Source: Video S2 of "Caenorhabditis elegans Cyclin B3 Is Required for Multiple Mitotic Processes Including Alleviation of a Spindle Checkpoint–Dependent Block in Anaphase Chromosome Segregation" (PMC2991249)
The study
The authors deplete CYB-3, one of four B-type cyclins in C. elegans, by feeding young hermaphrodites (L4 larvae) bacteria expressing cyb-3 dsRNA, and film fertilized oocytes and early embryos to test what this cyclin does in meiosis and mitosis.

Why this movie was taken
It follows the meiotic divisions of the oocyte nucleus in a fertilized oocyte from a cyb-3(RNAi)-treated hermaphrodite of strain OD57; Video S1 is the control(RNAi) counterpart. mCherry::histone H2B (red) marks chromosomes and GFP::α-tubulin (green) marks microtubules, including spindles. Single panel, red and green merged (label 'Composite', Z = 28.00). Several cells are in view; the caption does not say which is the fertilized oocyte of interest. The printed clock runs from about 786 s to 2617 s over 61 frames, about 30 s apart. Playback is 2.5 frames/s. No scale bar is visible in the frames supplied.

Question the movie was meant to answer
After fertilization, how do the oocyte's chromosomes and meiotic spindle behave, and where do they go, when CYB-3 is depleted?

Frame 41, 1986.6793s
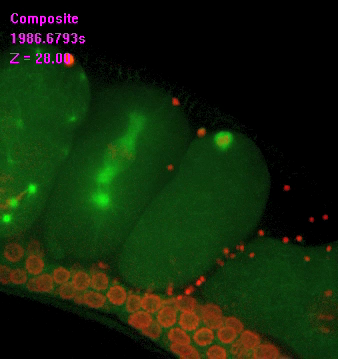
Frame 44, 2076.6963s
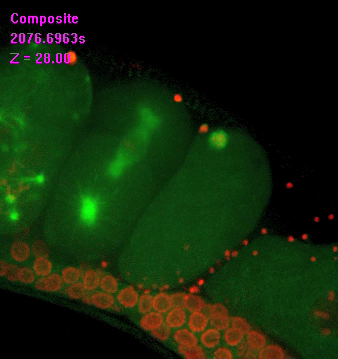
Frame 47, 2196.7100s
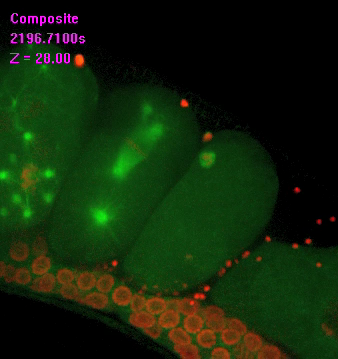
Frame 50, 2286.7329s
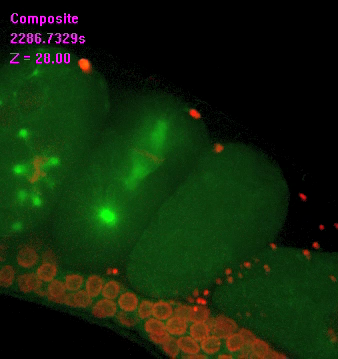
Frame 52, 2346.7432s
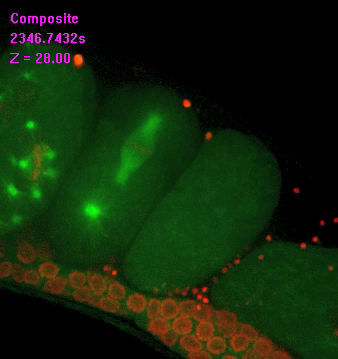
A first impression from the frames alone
A centrosome that has already left the spindle splits again while the chromosomes remain in one plate. Seen: the lower centrosome resolves into two foci around frames 40-41. One daughter leaves, elongates for a time (frames 54-59), looks round at frame 60 and is two unequal touching foci at frame 61. The H2B plate stays undivided throughout. Known: centrioles normally disengage around mitotic exit, and duplication usually follows in the next cycle. Inference: if the first split separated a centriole pair, the second means the daughter had duplicated and disengaged within about 11 minutes during a metaphase-like block. The centrosome cycle would then be running free of the chromosome cycle. The weaker alternative is mechanical tearing of pericentriolar material without centriole duplication.

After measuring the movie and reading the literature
A stray spindle-pole aster shows two dots
In one worm egg whose chromosomes stay lined up because cyclin B3 was removed, a microtubule-organising centre drifts off its spindle and, ten and a half minutes later, shows two bright dots in the film's last frame, which may be an ordinary delayed separation rather than a second duplication.

The test that matters, counting centrioles before and after the last frame, cannot be run, and the double focus has not been seen to persist. In 1 zygote, 1 aster and 1 frame of 61, the claim is a lead.

What is seen: in the zygote beside the filmed oocyte, the lower spindle pole shows two foci at frames 38-40, and the outer one leaves from frame 41. The free aster is fairly round through frame 53, stretches to a length/width of 1.7 by frames 58-59, eases to 1.3 at frame 60, and has two maxima 10 px apart with a clear dip at frame 61. Round neighbouring spots argue against smear. The H2B plate is never seen to divide, but it is too dim late on to describe closely.

What caused this is untested. The focus left behind hardly moves, and a double profile was there in 2 earlier frames. In S8, kinetochore-fibre ends have foci separate from the asters before anything parts, matching the paper's pinched poles. So a whole centrosome may have left a pinched pole, and frame 61 would then be its first, late separation. I put this at about 40%. Astral intensity, measured to decide which focus is the centrosome, overlapped and did not decide.

A true second round gets about 30%. For it: the 630 s gap, a first split timed close to the paper's centrosome breakdown, a second breakdown roughly 10 min after the first in S8, and many poles in an older neighbour. Against it: S8 gave no second resolved pair (0 of 1 testable; S6 ends too early), the aster here brightens and is never seen to disassemble between the two events, and the neighbour has been through interphase. Mechanical stretching of pericentriolar material gets about 22%; an earlier stretch at frames 43-44 reversed without a split.

The broad idea is not new. The source paper reports centrosomes that disassemble, reform and separate beside aligned chromosomes, and Cabral 2013 reports centrosome cycles continuing despite failed segregation without separase. The figures opened (1, 3-7, S3, S4) show no released aster and end earlier. What is left as new is one aster's history in one zygote.

Filming past this point with a centriole marker would decide: two centrioles at release becoming one in each focus means delayed separation; one becoming two and then parting means re-duplication; one or none in a focus means torn material.

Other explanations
1. Second disengagement after re-duplication (the first reader's reading), about 30%. For: 630 s gap; the first split falls 570-690 s after NEB (my reading of NEB, frames 18-22), near the 655 s to centrosome breakdown that the paper's averages give; in S8, 1 of 1, a second breakdown at frames 69-72 follows the first at 48-52 by roughly 10 min at the Methods' 30 s interval (no printed clock); the older neighbouring embryo has about seven or more poles round one chromosome mass (rough count, 1 embryo), though it has passed through interphase nuclei and is not a single-plate case. Against: 1 frame; no resolved second pair in S8; S8's and the controls' asters are torn into fragments at breakdown, while here the aster brightens and is never seen to disassemble.
2. Mechanical stretching or tearing of pericentriolar material, about 22%. For: elongation at frames 43-44 reversed and eased again at frame 60; torn asters in S5, S8 and S11. Against: two compact foci at frame 61.
3. Motion, noise, compression or an unrelated aster arriving, about 8%. Against: round neighbouring spots, no second aster seen approaching.

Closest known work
PMC2991249 (source, opened): same uncoupling, centrosomes reform and separate beside aligned chromosomes. Left over: the two-step history of one aster, release then a double focus 630 s later.
PMC3722485 (Cabral 2013, opened): nearest other paper. In sep-1(RNAi) embryos centrosome duplication cycles continue 'despite continued failure of chromosome segregation', and centrioles separate as cortical pulling acts on disassembling pericentriolar material; controls separate 238 +/- 28 s after NEBD. It differs in gene; it also used centriole markers. It makes continued cycling expected, so only the cyb-3 single-plate case would be new, if real.
PMC5829501, PMC6684319, PMC4215990, PMC3411242: abstracts or openings only; centrosome disassembly, uncoupling in worm intestine, CYB-3 dosage.

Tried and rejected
Smear or double exposure at frame 61: not supported. Astral ring intensity to locate the centrosome: overlapping, undecided. First plate finder locked on a polar body at frames 40-41; repeated with a tighter box, which still places the plate poorly from frame 41. Search of S8 for a second resolved pair: came out negative, elongation and breakdown only. Pole count in the neighbouring embryo: visual, embryo cut by the image edge. Not run: centriole counts (no marker), persistence after frame 61 (movie ends), other z-planes (not supplied).

